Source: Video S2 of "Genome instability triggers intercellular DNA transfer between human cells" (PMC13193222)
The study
The authors induce genome damage or chromosome segregation errors in cultured human cells, and test whether DNA that ends up in the cytoplasm can affect neighbouring cells.

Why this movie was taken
Cells in culture migrate, which makes thin connections between them hard to follow. To limit migration, the authors treated RPE-1 cells (hTERT-immortalized, diploid human retinal pigment epithelium) with cytochalasin D, an inhibitor of actin polymerization; the methods give 5 µM, added immediately before imaging. Whether mitotic inhibitors (CENP-E/Mps1) were also present in this movie is not certain. Single panel, grey transmitted light that appears to be DIC, with no fluorescent marker shown. Methods: 20x objective, 5-min intervals. The printed clock runs from 0 to 720 min over 145 frames. The scale bar has no printed length.

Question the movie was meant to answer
How do the shape and movement of the cells, and any connections between them, behave over time under cytochalasin D?

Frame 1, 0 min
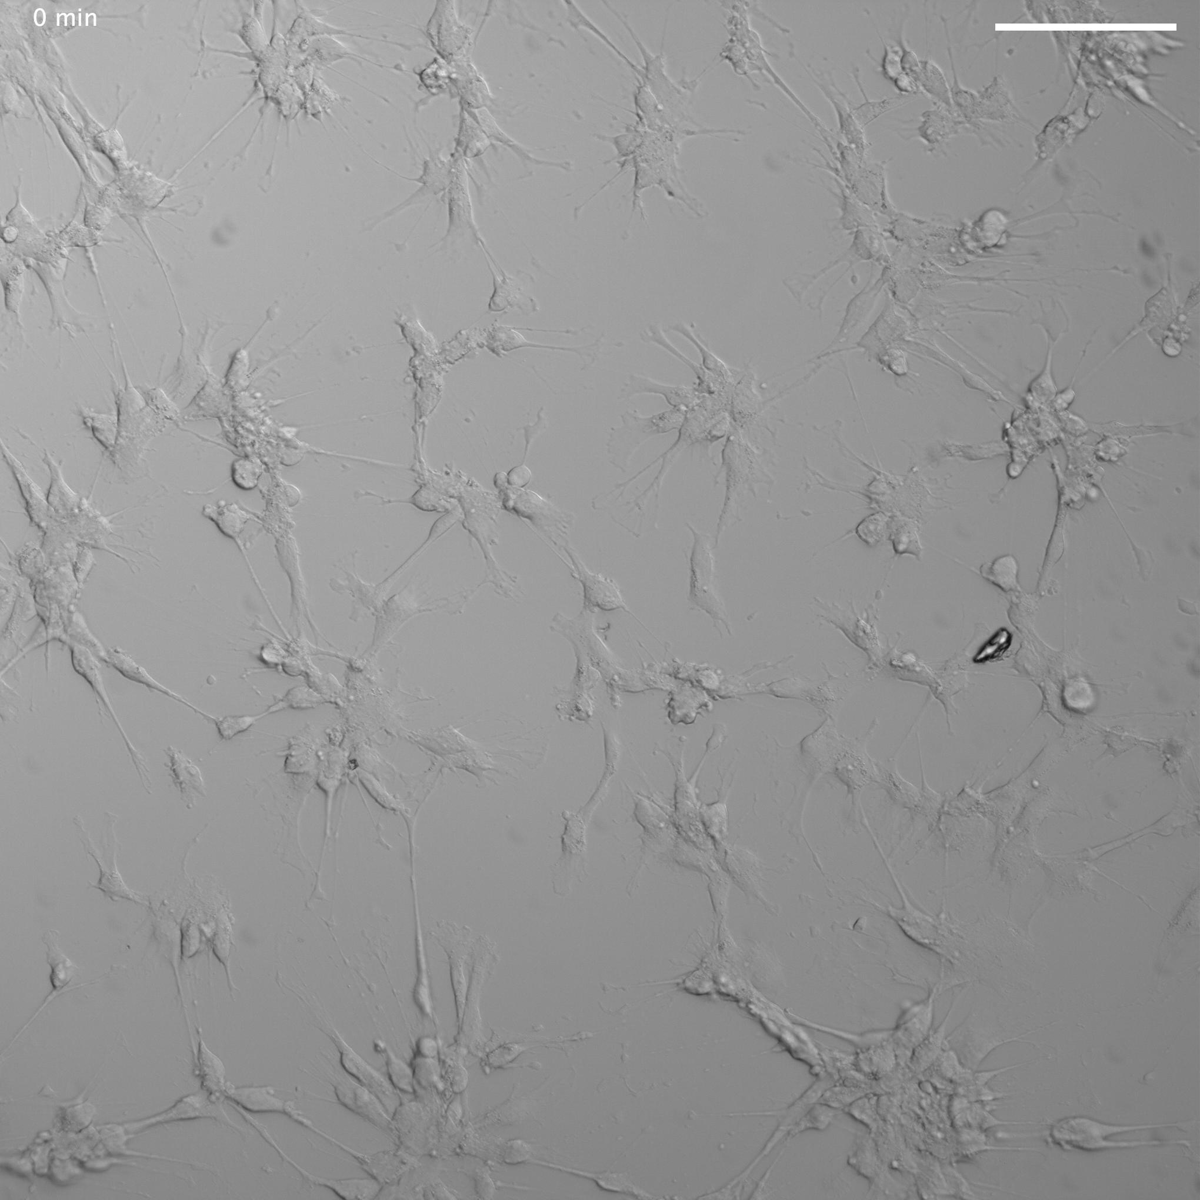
Many of these RPE-1 cells are already losing their spread shape at clock zero: they are drawn into knobbly clusters from which thin, often branched processes radiate across bare substrate, while others still lie flat as broad, thin sheets without ruffling edges. Untreated RPE-1 cells normally lie flat, held out by stress fibres and focal adhesions, and crawl by pushing actin-driven lamellipodia forward. Cytochalasin D caps the growing barbed ends of actin filaments, and in other cultured cells the network then breaks up and contracts into foci. The cell body pulls inward while still-attached strips stay behind, probably stiffened by microtubules. This partly arborized state suggests the drug acted before the first exposure, within minutes, although one frame cannot show the collapse itself.

Several long, straight strands span the gaps between clusters, some with small swellings along them, and they look taut. They could be retraction tails resting on a neighbour, open cytoplasmic tubes, or bridges left from division; DIC shows neither membrane continuity nor DNA, so their content is unknown. A few smooth, round cells sit on the clusters and may be mitotic, or loosely attached or dying.

With crawling suppressed, the experiment can ask whether these links persist, break or re-form, and how far the bodies still move without normal actin assembly.

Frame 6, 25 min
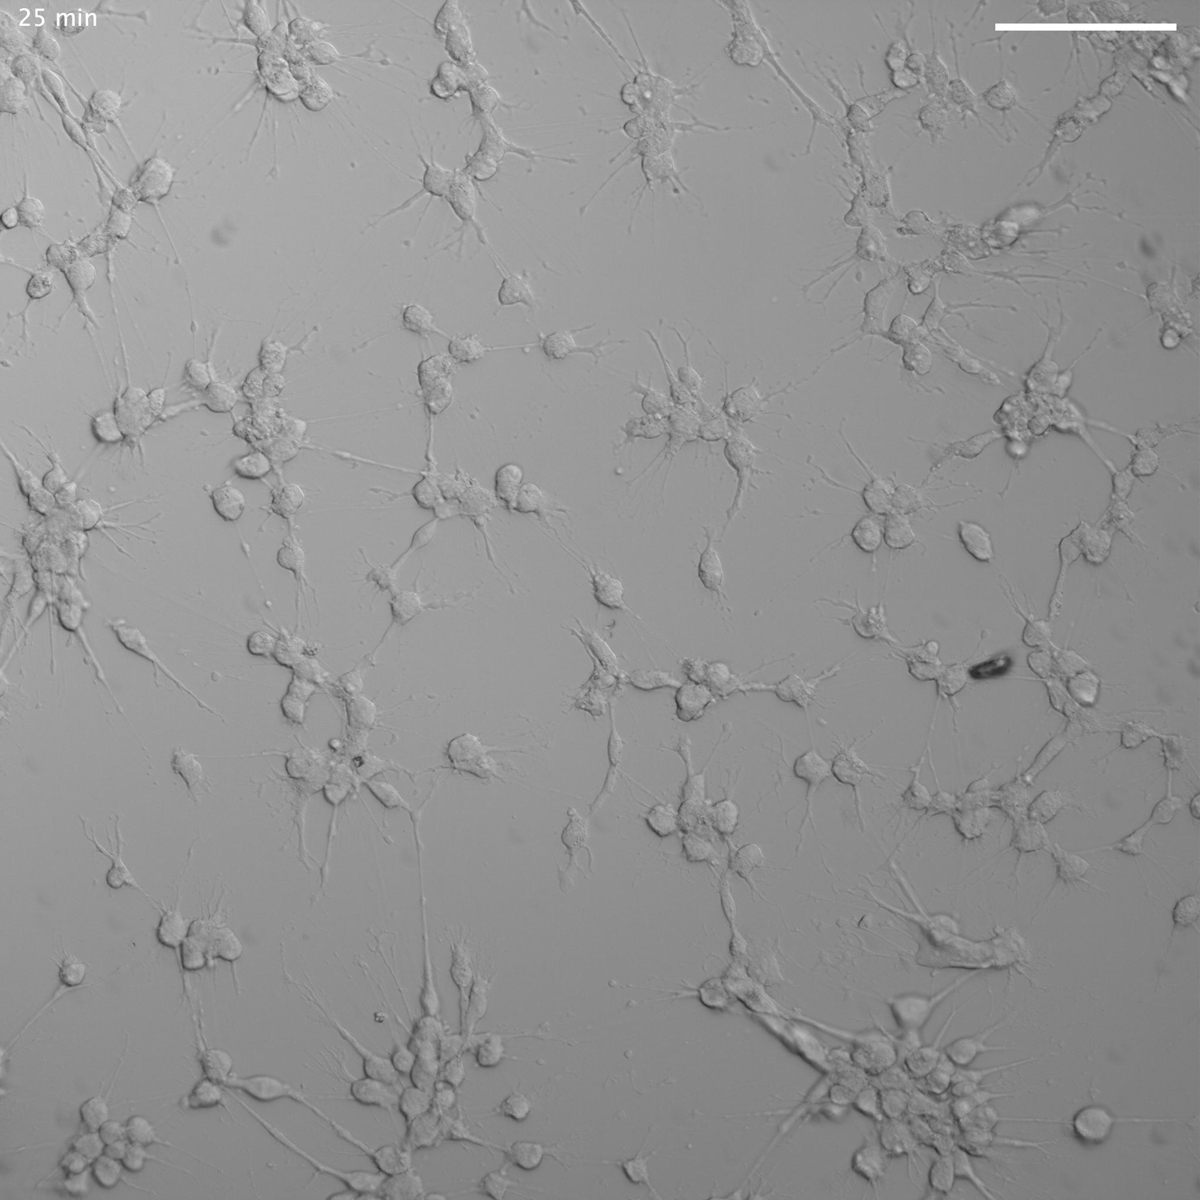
The cells are rounding up: across the field cytoplasm gathers into compact bodies, so the knobbly clusters begin to resolve into separate, smooth-edged cells like beads on strings, although many still carry long processes. A change shared by the whole field within 25 minutes points to a common drug response, not mitosis. Probably cytochalasin breaks up the stress fibres and weakens focal adhesions, while residual myosin pulls the remaining actin inward.

Broad processes thin or withdraw, leaving fine retraction fibres. Links have mixed fates: the long strand between the left-centre clusters and the one descending to the lower cluster stay attached, now carrying less cytoplasm, whereas a spindle-shaped cell beside the far-left cluster has lost its bridge to a neighbour. One cell in the right-hand chain has come free. Many present links therefore look like remnants of earlier contact, stretched as bodies withdraw, although DIC cannot show whether their cytoplasm is continuous.

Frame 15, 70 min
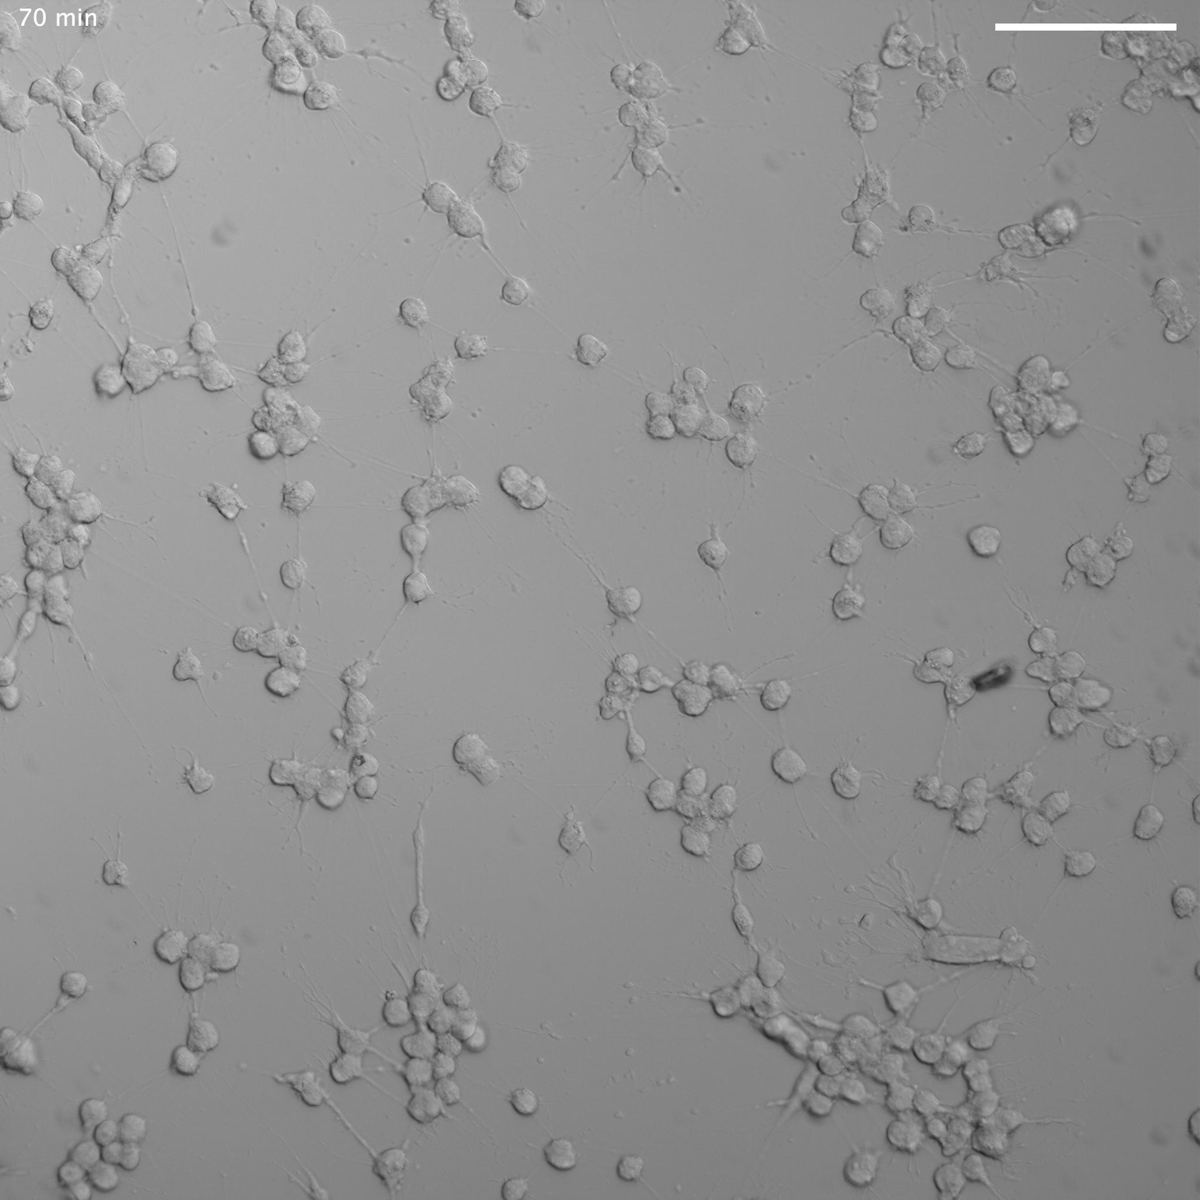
The cells are well into their collapse: the chains and networks split into islets of near-spherical cells, and the area they cover has shrunk by about a fifth since the start and is still falling. Where one side lets go, the body is reeled toward its remaining anchor. The spindle-shaped cell beside the far-left cluster moves along its own tail and ends as a small, spiky body. Residual myosin tension and membrane recoil probably drive this passive displacement, with no lamellipodia visible.

The long strand above the lower cluster, still attached at 25 min, frees its upper end by about 50 min. By 70 min it is the tail of a small spindle-shaped cell that has separated from the cluster, so this link was at least partly a stretched cell process. The left-centre strand thins to a barely visible fibre. Other fine threads still join separated bodies, while neighbours within islets remain pressed together, probably by surviving cell-cell adhesions. One elongated cell above the lower-right cluster resists rounding.

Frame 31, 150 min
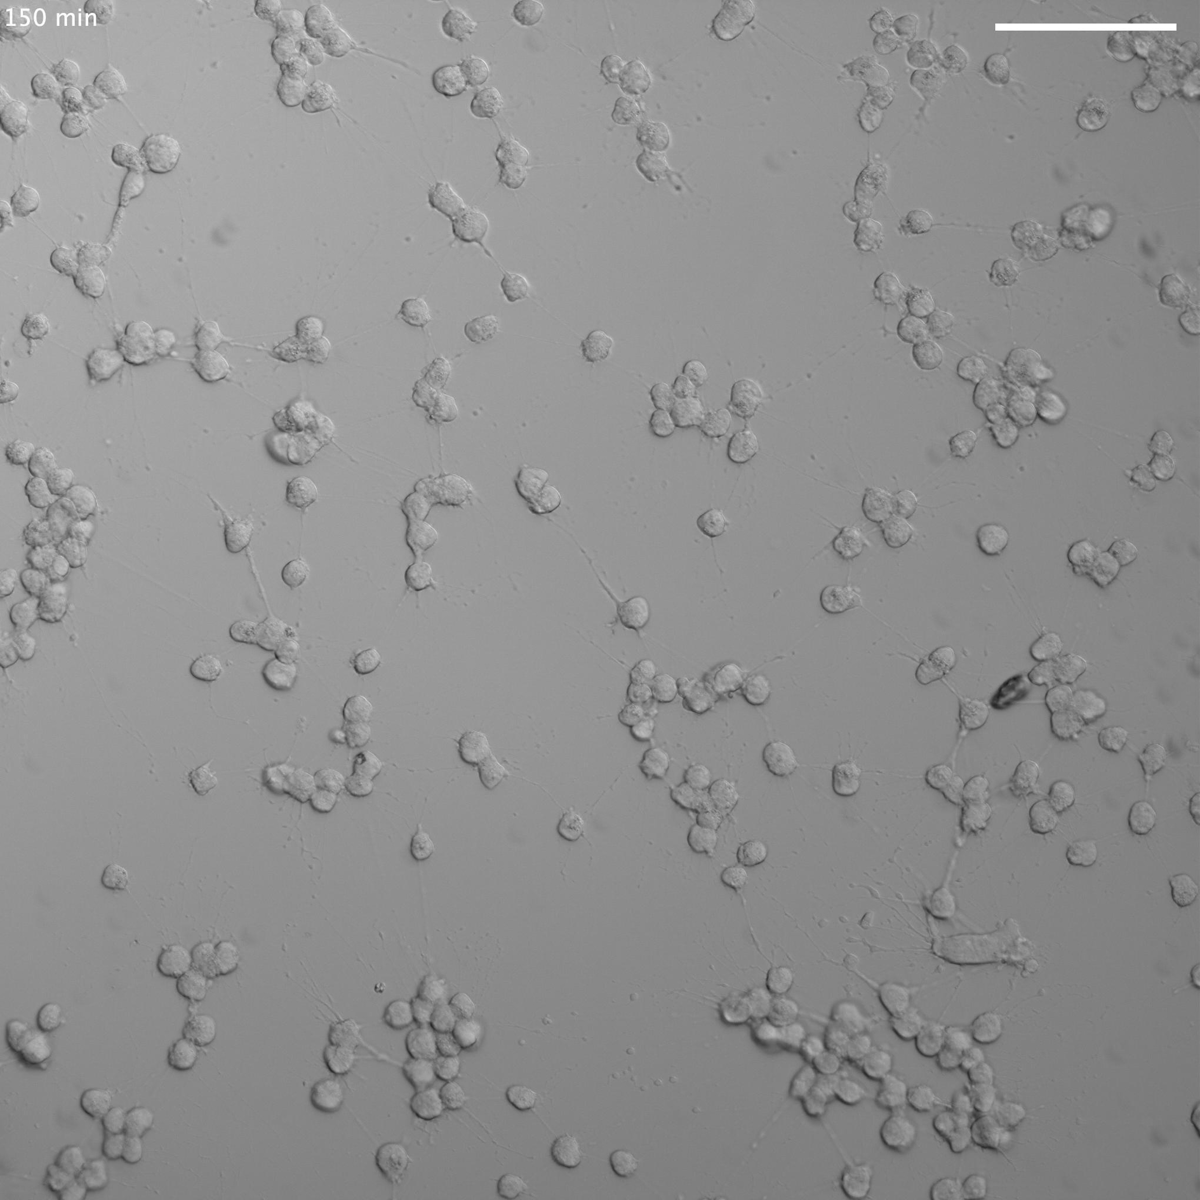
The RPE-1 cells keep rounding and reeling themselves in, mostly by about 110 min and more slowly after that. The spindle-shaped cell above the lower-centre cluster gathers into a sphere at the far end of its tail, with a fine thread now running back to the cluster. Above the lower-right cluster, a stalked cell joins its upper neighbour between about 95 and 110 min, drawing its broad lower link into a similar thread. Residual contractility and membrane tension, resisted by surviving attachments, probably drive both.

Links do not share one fate. The spiky cell left of centre shortens its strand as it moves toward its neighbours, whereas the strand between the two lower-left cells is lost. Above the elongated cell, which still resists rounding, a link persists, becomes more distinct and from about 130 min gains a swelling near its upper end. Cytoplasm may be entering it from either side, or slack process may be bunching up; DIC cannot show whether it is continuous between cells.

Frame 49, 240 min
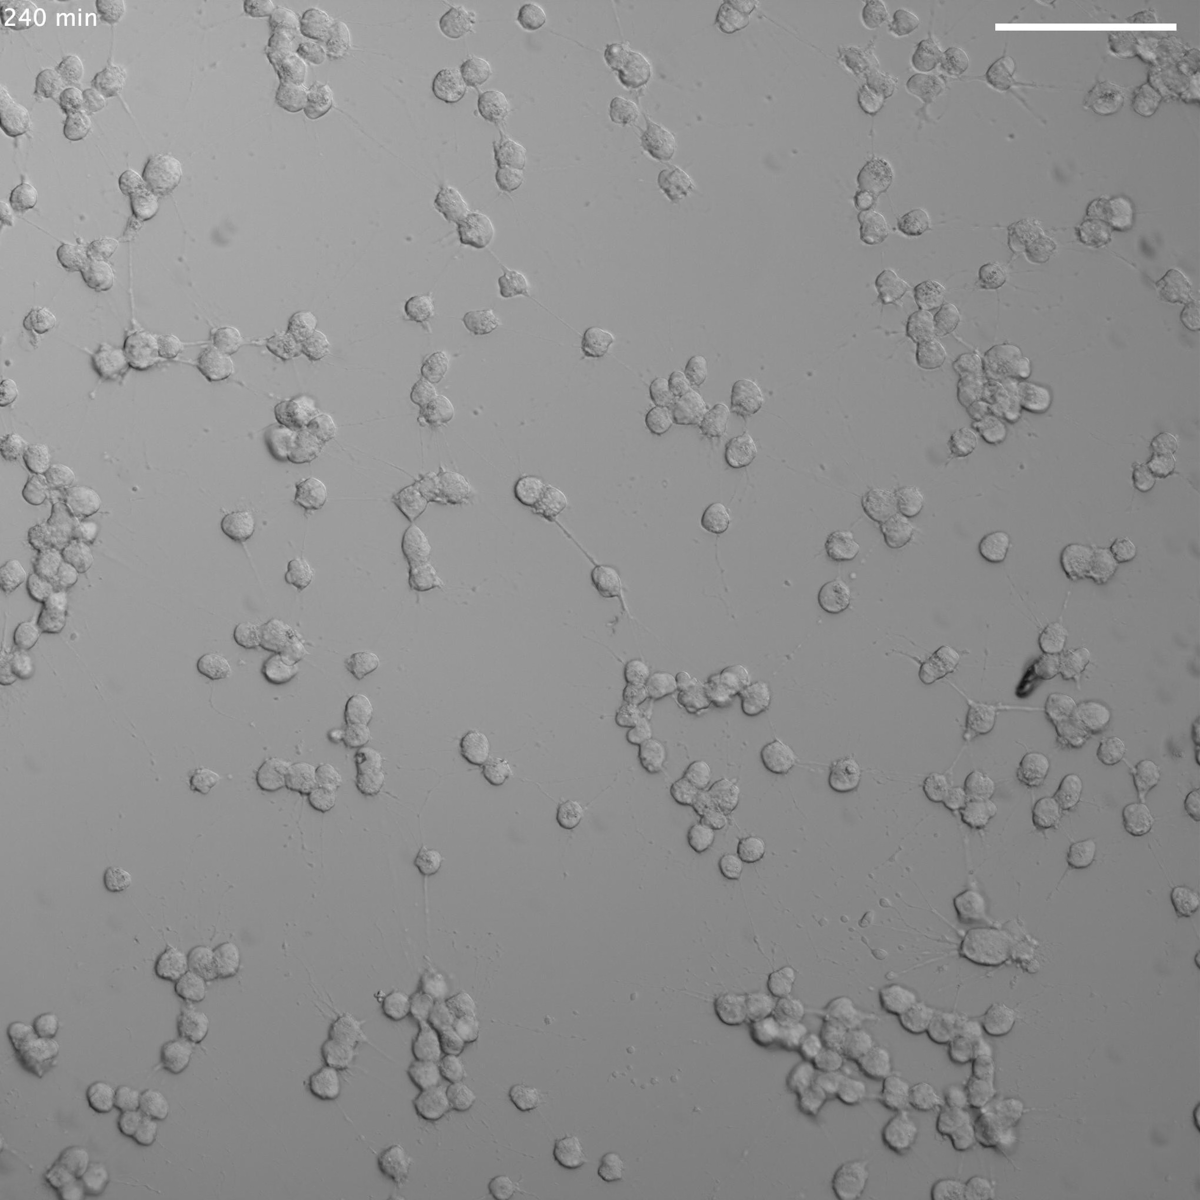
The last spread RPE-1 cells are now giving way, so rounding continues slowly well past 110 min. The elongated cell above the lower-right cluster shortens into an oval, leaving a fan of retraction fibres on its former territory. The swelling on the link above its strand-linked neighbour moves down toward that neighbour, then divides between about 195 and 205 min: one part settles against this cell, while a smaller bead runs up to the cells at the other end, leaving a bare thread by about 225 min. Material on a link can therefore move both ways. This looks more like a process splitting and recoiling to both ends than one-way delivery, and DIC cannot show whether anything enters either cell.

At upper left, the broad bridge between two groups holds until about 220 min, then recoils into the upper group, as expected when one attachment fails under tension. Near the centre, a cell moves along its strand toward a rounded pair, trailing a fibre behind. Residual contractility and membrane tension probably drive both. Other links persist as bare threads, so linked cells can still be displaced without visible lamellipodial crawling.

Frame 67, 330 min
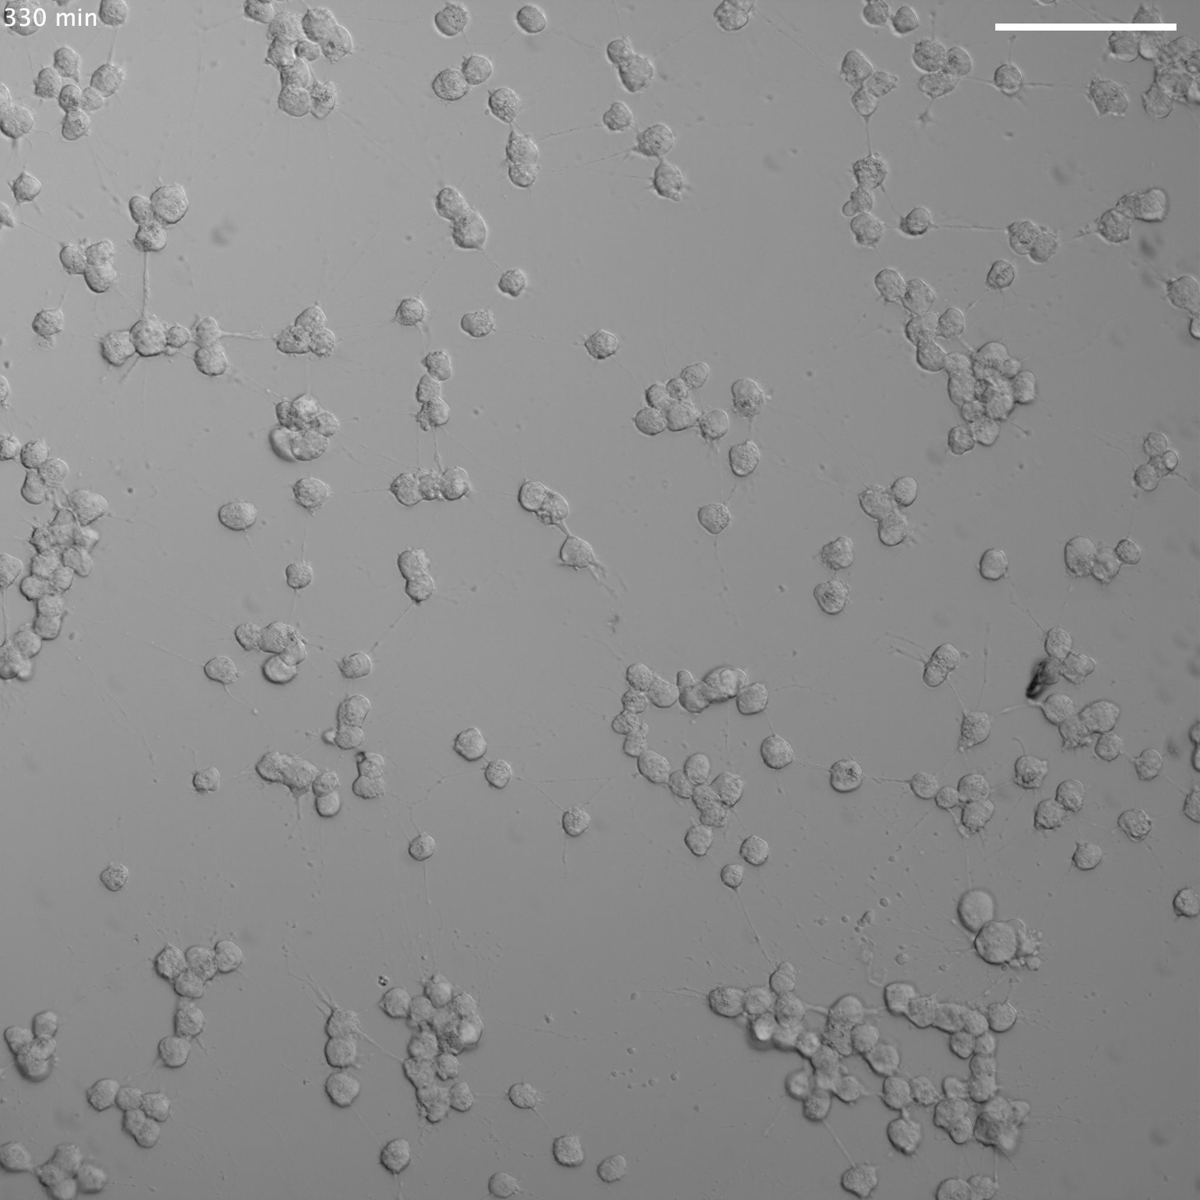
The RPE-1 cells are now mostly rounded, and their residual tension shows as regrouping: groups close up or split as attachments hold or fail. Near the upper left, a pair is drawn against its left neighbours while its link to the right-hand group stretches but persists. In the centre, the strand-linked cell nears its rounded pair, trailing a frayed process, and the curved chain below meets the adjacent cluster. Residual contractility and recoil probably drive this, with no visible lamellipodia.

Left of centre, a lower pair separates from its upper partners by about 255 min, then rounds. A straight thread to the cell below it, broad at 55 min and barely visible around 240 min, becomes distinct again with beads on it, so this is most likely the old fibre and not a new contact.

Above the lower-right cluster, the last elongated cell becomes a sphere. Its upper neighbour's tapered process breaks into beads at about 305 min, and these run up the link to the cells above by about 330 min: part of one cell's process ends on other cells, though uptake is not shown. Meanwhile the neighbour rounds into a larger, smooth sphere between about 300 and 325 min. Loss of that anchor may release it; swelling or mitotic rounding is possible, but DIC shows no chromosomes to decide.

